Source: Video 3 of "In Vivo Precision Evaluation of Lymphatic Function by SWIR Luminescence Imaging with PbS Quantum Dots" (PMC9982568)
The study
The authors inject luminescent tracers into the skin of anaesthetised male Sprague-Dawley rats and image the lymphatic system from outside the body in the shortwave infrared (SWIR). They compare lead sulfide quantum dots (PbS Qdots, emission peak about 1,300 nm) with the clinical dye indocyanine green (ICG), in the tail and hind limb of normal rats and in a tail lymphedema model.

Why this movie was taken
It belongs to the normal hind limb imaging, most probably with PbS Qdots; the text cites Videos 3 and 4 together for that group. It is not stated whether the dorsal or ventral side is filmed, and ICG cannot be fully excluded. Single greyscale panel: brightness is tracer luminescence, excited at 808 nm and collected through a 1,250 nm long-pass filter with an InGaAs camera. The limb itself is unlabelled. Frame interval, start time relative to injection and scale are not given.

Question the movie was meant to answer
Where does the tracer signal go in the hind limb over time, and how is it distributed along its path?

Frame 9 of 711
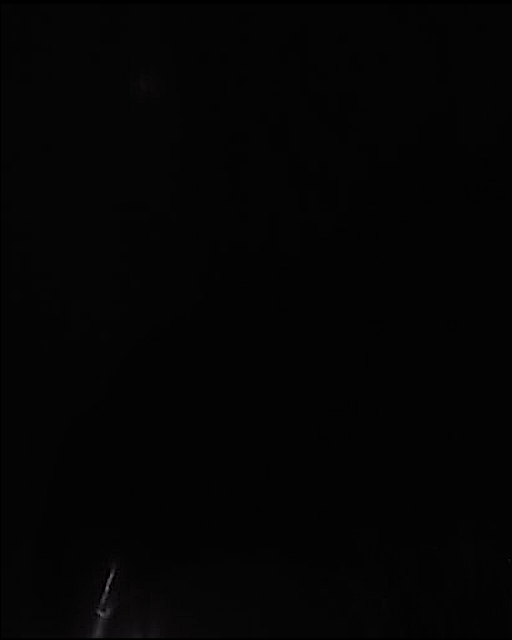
The rat hind limb drains its interstitial fluid through lymphatics, and this experiment asks where a tracer placed in the skin goes once they take it up. In general, blind-ended initial lymphatics in the dermis admit fluid and particles through flap-like junctions between their endothelial cells, then pass them to collecting vessels. Collectors are chains of lymphangions, segments bounded by one-way valves and wrapped in contractile muscle, which pump lymph toward the body. In rats, tracer from the footpad runs up the dorsal side to the popliteal node and on to iliac nodes, whereas ankle injections fill medial routes to iliac or inguinal nodes (PMC8668128). Tracer luminescence should therefore reveal which collectors carry lymph, and whether it travels as a continuous column or in discrete packets.

At this moment a collector is probably just starting to fill at one edge of the limb. A short streak lengthens from its hooked base and brightens within these first frames, as a column of tracer entering a vessel would; a rigid needle would not lengthen, although tracer running inside one cannot be excluded. The limb shifts while this happens, so it may be being handled or injected. Elsewhere the drainage route carries no visible tracer, but darkness does not mean the vessels are inactive, because unlabelled lymph is invisible here.

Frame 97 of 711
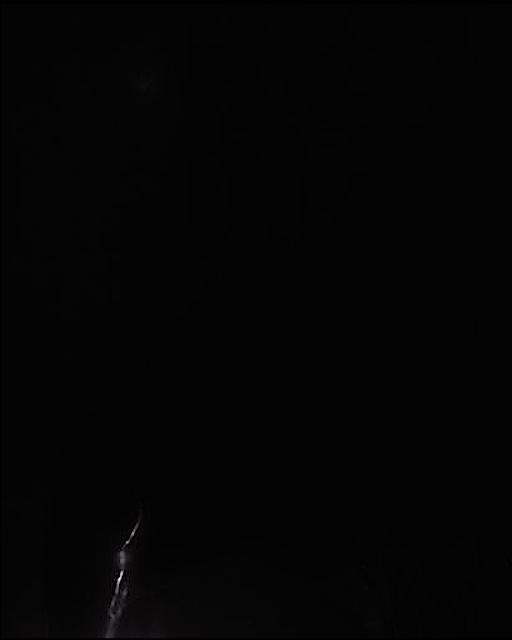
Tracer is now filling a lymphatic collector and moving along it away from the edge where it entered, presumably the foot, toward the body. The first streak brightens sharply by about frame 23 and extends into a thin, bending path, with a fainter strand beside its base that suggests a parallel or looping channel.

The front moves fast at first, crossing a blurred swelling and entering an oblique segment, and the limb is still shifting then, so injection or handling pressure may be helping. After that the advance is slower and comes in packets. About every ten frames, the tracer in the swelling gathers at its downstream end while its upstream end dims, and a bright slug then enters the oblique segment. That repeated local emptying and downstream filling, beside a stretch that stays steady, is what lymphangion contraction would produce, although the vessel wall is not resolved.

Tracer stays confined to the narrow path, as expected for flow inside a vessel rather than diffusion through tissue. The blurred stretch is probably a lymphangion lying deeper, where tissue scatters its light.

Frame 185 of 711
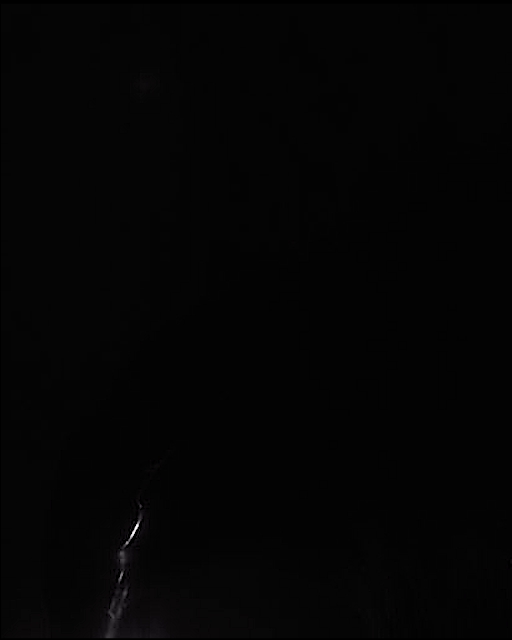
The collector is now pumping its tracer load toward the body in separate packets: the oblique segment brightens while the stretch just upstream of the blurred swelling fades. That opposite change argues against a general rise in signal and fits stored tracer moving along the vessel, with the supply behind it weakening.

The loading is stepwise. Roughly every sixteen to twenty frames, about half as often as before, the upstream end of the swelling dims as its downstream end brightens, and the lower oblique segment then fills; near frame 129 one such slug moves on into the middle of the segment. The swelling therefore behaves as a contracting lymphangion, not as a node, which would retain particles, and its signal falls later in the interval.

Beyond the bend, a much fainter thread lengthens gradually toward the body, so some tracer is passing onward. The sharp drop in brightness there suggests that inflow exceeds outflow, probably because of a valve or narrow segment, although dilution by joining lymph or a deeper course could look the same. Collector valves normally prevent backflow and so hold such gains.

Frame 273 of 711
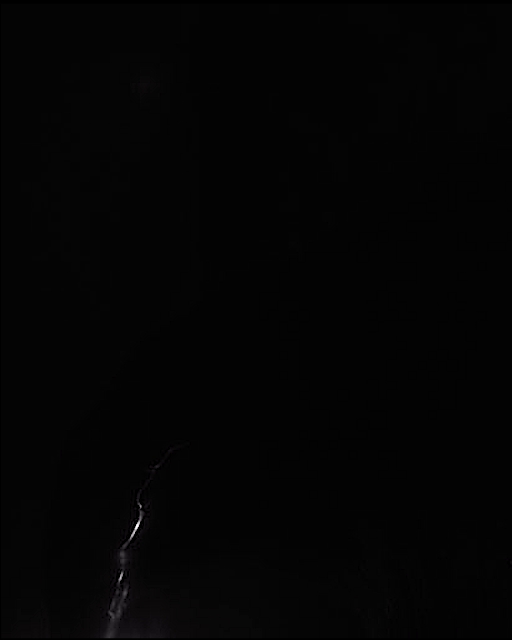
The collector is now passing part of its held load onward, most of it in one burst. The thread beyond the bend changes little until about frame 250, when the lower oblique segment, loaded by recent packets, shifts its tracer forward, the short stretch just before the bend briefly dims, and the thread roughly doubles in brightness within a few frames. It becomes a nearly continuous winding channel whose tip curves further along the limb.

A fixed difference in depth could explain why the thread is fainter, but not why it brightens, so more tracer must be getting through. The bend therefore acts as a partial restriction rather than a block, probably a valve that the segment upstream pushes lymph through when it contracts. A small bright kink partway along the thread may be another valve site or a branch point.

The blurred swelling still sends packets onward, now about twenty to thirty frames apart. The stretch upstream of it stops fading and brightens a little, so supply has not run out. No node has visibly filled.

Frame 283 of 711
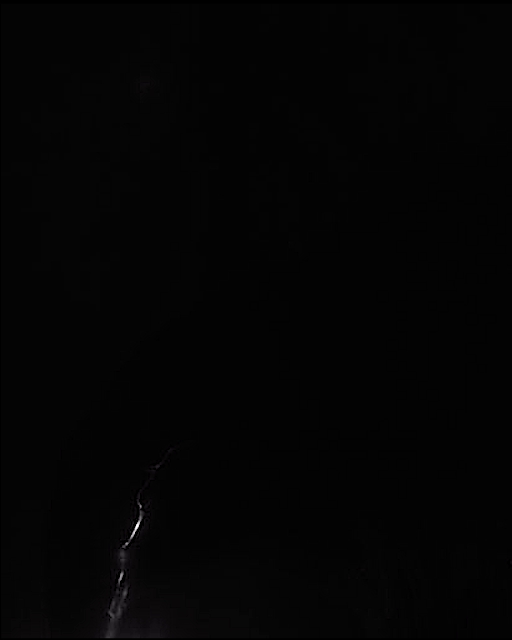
The collector's overall tracer distribution holds nearly steady over this short interval, but one packet moves within it. Near frame 279 the tracer in the blurred swelling tightens to a spot at its downstream end, then loosens as a small bright bead appears at the start of the oblique segment. A lymphangion emptying into its neighbour would look like this, and it repeats the earlier pattern.

The packet does not visibly reach the bend. The oblique segment keeps most of its load, and the thread beyond keeps its course and reach, with slight unevenness no larger than frame-to-frame flicker. The surge that sharpened the thread has therefore not continued, which fits intermittent passage through the bend: several packets may have to load the oblique segment before lymph is pushed past it.

A very dim, diffuse patch far from the thread lies outside the limb's faint outline, on the surface behind it, and has been there since before tracer filled the collector. It is stray light or reflection rather than a node.

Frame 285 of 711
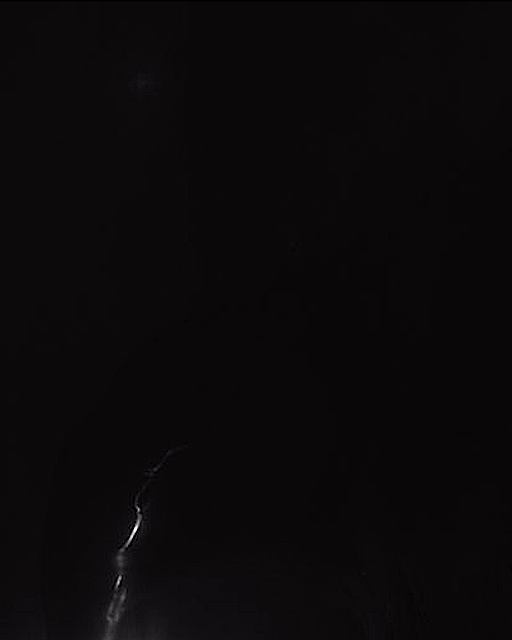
The collector shows no clear new transport over this interval. Its whole tracer-filled path, from the entry stretch through the oblique segment to the thread beyond the bend, shifts slightly as one unit and keeps its shape. The surface behind the limb shifts the other way, so the limb itself moved, probably across a cut or restart of the recording. A contraction wave would instead narrow or displace one segment after another.

The whole field, limb and surroundings alike, brightens at the same step, so the clearer tip of the thread and the slightly stronger blurred swelling cannot be read as tracer gain. The tip reaches about as far relative to the bend as before, where it was already faintly present. Tracer remains mostly held in the oblique segment, consistent with the partial restriction at the bend.

The distant patch brightens too, but it shifts with the surface behind the limb and not with the collector, which confirms that it is not a node.

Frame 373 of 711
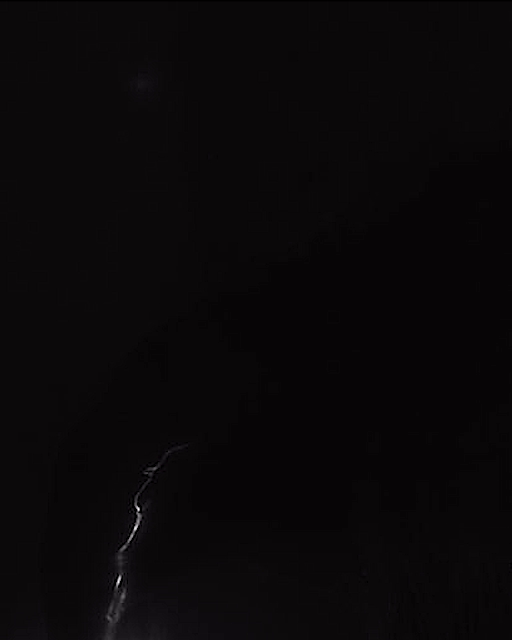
The collector is now unloading its held tracer through the bend in repeated strokes. The oblique segment dims while the thread beyond brightens two- to threefold, and the thread gains most in steps near frames 309, 341 and 369, just as the short stretch before the bend briefly empties. The limb does not move with these steps and the stretch upstream shows no matching dips, so local lymphangion contraction is the likely cause. The partial restriction lets lymph through at each stroke, and the difference in load across it shrinks.

The blurred swelling fades but still sends packets forward. The stretch upstream of it brightens, so supply is increasing.

The kink now resolves into a small hooked or doubled strand, probably a side branch or short loop filling beside the main channel, though a folded vessel would look similar.

The thread's end brightens but barely advances. It may mark a slow front, or the place where the collector dives deeper and tissue hides it; near frame 331 its outer part dims briefly as faint signal appears beyond it, so some tracer does pass.

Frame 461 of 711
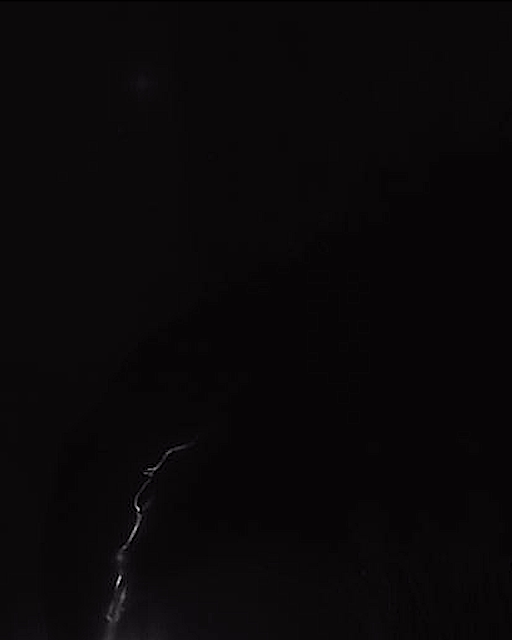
The collector keeps pumping its held tracer toward the body, and its load is now spread more evenly across the bend. The oblique segment dims while the outer stretch of the thread nearly triples in brightness; the inner thread holds its level, so inflow and outflow there roughly match.

The flow is pulsed. The short stretch before the bend empties briefly near frames 403, 427 and 439, and the inner thread brightens each time. The outer thread also empties at about frames 377 and 427, while the faint end beyond it brightens at the same moment. Each gap refills within a few frames, so these are probably contractions of separate lymphangions, not fixed narrowings.

The thread's end reaches slightly farther, into a faint blur, as expected for dilute tracer or a vessel sinking into scattering tissue. A dim strand leaving the bend beside the main thread becomes clearer, probably a parallel or branching collector, so the bend may be a junction as well as a valve site.

The blurred swelling tightens into a spot near frames 405 and 461, the same stroke seen earlier but now much less frequent.

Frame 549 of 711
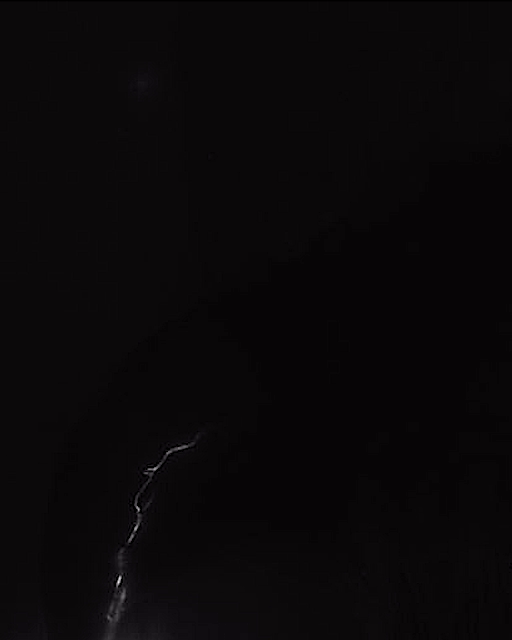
The collector keeps pumping tracer out of the oblique segment and into the outer thread, which doubles in brightness, with its largest step just after frame 529. At about frames 483 and 529 the outer thread shows a brief dark gap while the vessel beyond it brightens, then refills within a few frames. A lymphangion that ejects forward and refills from behind would do this.

The oblique segment behaves in the same way. Gaps open just before the bend and in mid-segment near frames 485 to 493 and again, several times, between 527 and 549, which is why it looks broken into dashes at the end. These gaps come and go at the same places, so they probably mark contracting stretches rather than lost continuity, with less tracer left to fill them.

A faint continuation now extends past the thread's former end, turning more sharply along the limb, so tracer is reaching new vessel; the earlier end was at least partly a dilute front. The side strand at the bend also sharpens, supporting a parallel branch. The blurred swelling makes one clear stroke, near frame 505.

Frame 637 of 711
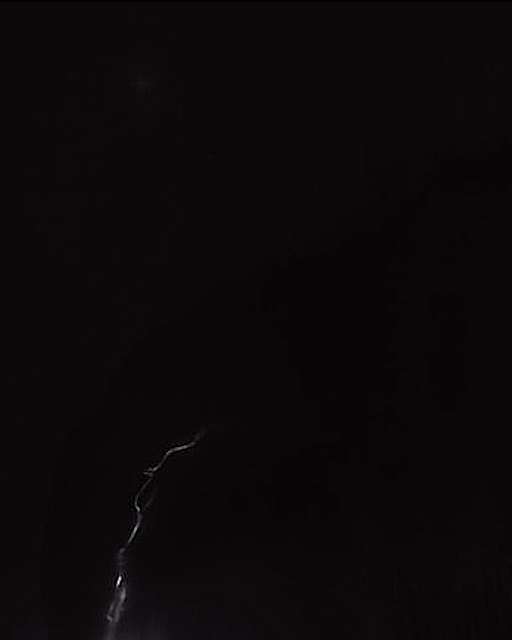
The collector now carries a thinner, more even tracer column, yet it is still pumping. The outer thread empties and refills at about frames 569 and 611, each time sending a flash into the vessel beyond. With the two previous strokes, this segment is beating at a nearly regular interval of about forty frames.

Near frame 599 the oblique segment and the stretch before the bend empty and the inner thread brightens; the kink dims about ten frames later and the outer thread immediately after it. That order suggests one wave of contraction or flow passing toward the body, though frame 569 shows that the outer segment can also fire alone. The blurred swelling makes one clear stroke, near frame 561, so neighbouring segments keep different rates.

The outer thread holds its brightness while the inner thread and the hooked strand at the kink fade, so that side channel or loop may be partly clearing. The parallel strand at the bend persists without clear gain. The continuation past the thread's end is still faint but brightens, as expected if each stroke adds tracer to it. Upstream, the collector stays bright, so supply persists.

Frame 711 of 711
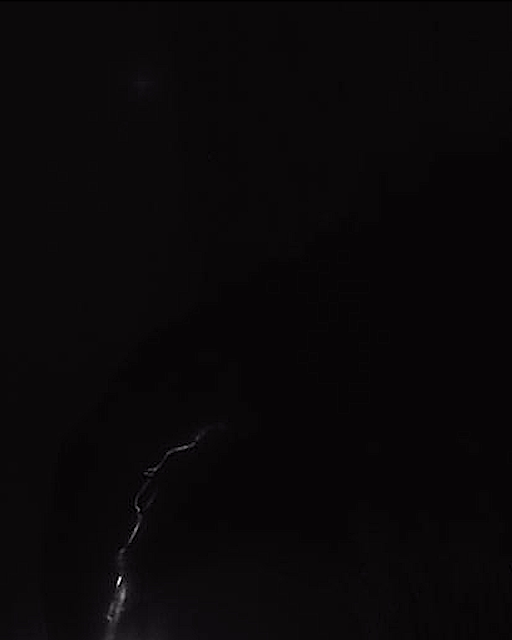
The collector goes on pumping to the end of the recording, with only a slow loss of tracer from the oblique segment. The outer thread empties and refills at about frames 655 and 699, keeping its interval of roughly forty-four frames, and each stroke brightens the continuation beyond it, which gains signal but little length. The stretch before the bend also empties briefly near frames 659, 667 and 707. At the first of these strokes the outer thread fires before the bend, so contraction does not always run in the direction of flow. The blurred swelling makes one clear stroke, near frame 641.

The outer thread otherwise holds its brightness, so delivery roughly matches onward loss. The stretch upstream of the swelling remains brightest and still brightens, so tracer is arriving there.

The parallel strand at the bend holds steady while the main thread beside it dims, and the two are now closer in brightness, as expected if flow is shared between two channels. The hooked strand at the kink persists.

Overall, tracer stays confined to one branching route, moved along it by repeated local emptying and filling that is best explained by lymphangion pumping. No node filling is seen.

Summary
Skin lymphatics take up interstitial fluid and particles, and valved collectors pump them toward the body. In this hind limb, tracer luminescence follows one such route from its entry at one edge, presumably the foot. By frame 9 a short first stretch is lengthening while the limb still shifts; by frame 97 tracer has moved quickly into an oblique segment, possibly helped by injection or handling, and then advances in packets. That segment loads up to about frame 185, and a burst near frame 250 makes the faint thread beyond a bend nearly continuous. At frame 285 the limb shifts and the whole field brightens, so that step is not transport. From then to about frame 461 the oblique segment dims while the thread brightens in steps, consistent with strokes pushing stored tracer past a valve or narrow segment. The outer thread brightens further to about frame 549 and then levels off. Throughout, short stretches empty and refill as the next stretch gains, most probably by lymphangion contraction. By frame 711 the visible route has two side strands and a faint continuation.

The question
The movie answers the question partly. Tracer runs from the entry edge through the oblique segment and the bend into a winding thread, which gains length between frames 97 and 273 and a faint extension by frames 549 to 711. It stays in narrow channels, without visible spread through tissue, and moves in packets. Its distribution is uneven: at frame 273 most of it lies upstream of the bend, whereas by frame 711 the outer thread and oblique segment are similar in brightness and the entry stretch is brightest. The destination is not shown, because the path fades out; the distant patch lies off the limb and is not a node. Pumping intervals can be given only in frames, and speed and tracer amount cannot be measured without timing, scale and depth correction.

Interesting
The pumping rate differs between segments. Strokes in the blurred swelling come about every ten frames at first and forty to eighty frames apart late in the movie, while the outer thread settles at about forty to forty-six frames from frame 483 onward. If the frame interval is constant, the first segment slows as the early load passes; because the outer segment does not slow with it, a changed playback rate is unlikely to explain the late part. In rat tails, packet frequency likewise peaks around tracer arrival and then falls to a steady level (PMC3744037). Confidence is high for the strokes, moderate for contraction as their cause, since the vessel wall is not resolved. Time-stamped imaging with and without a drug that blocks lymphatic contraction would test it.

Strokes pass between segments in no fixed order: near frames 599 to 611 they run toward the body, but near frame 655 the outer thread fires before the bend. Rat mesenteric collectors outside the body can conduct contractions in either direction, and inflow and outflow pressure bias it (PMC12148206). Confidence is low with so few events; faster imaging while inflow pressure is varied would test it.

The collector appears to split at the bend and may rejoin before the kink. The second strand is scarcely visible at frame 285 but clear by frame 549, suggesting a parallel channel filled later, perhaps at higher resistance. I am fairly confident of two strands, less so that they rejoin. Higher magnification and vessel staining after imaging would test this.

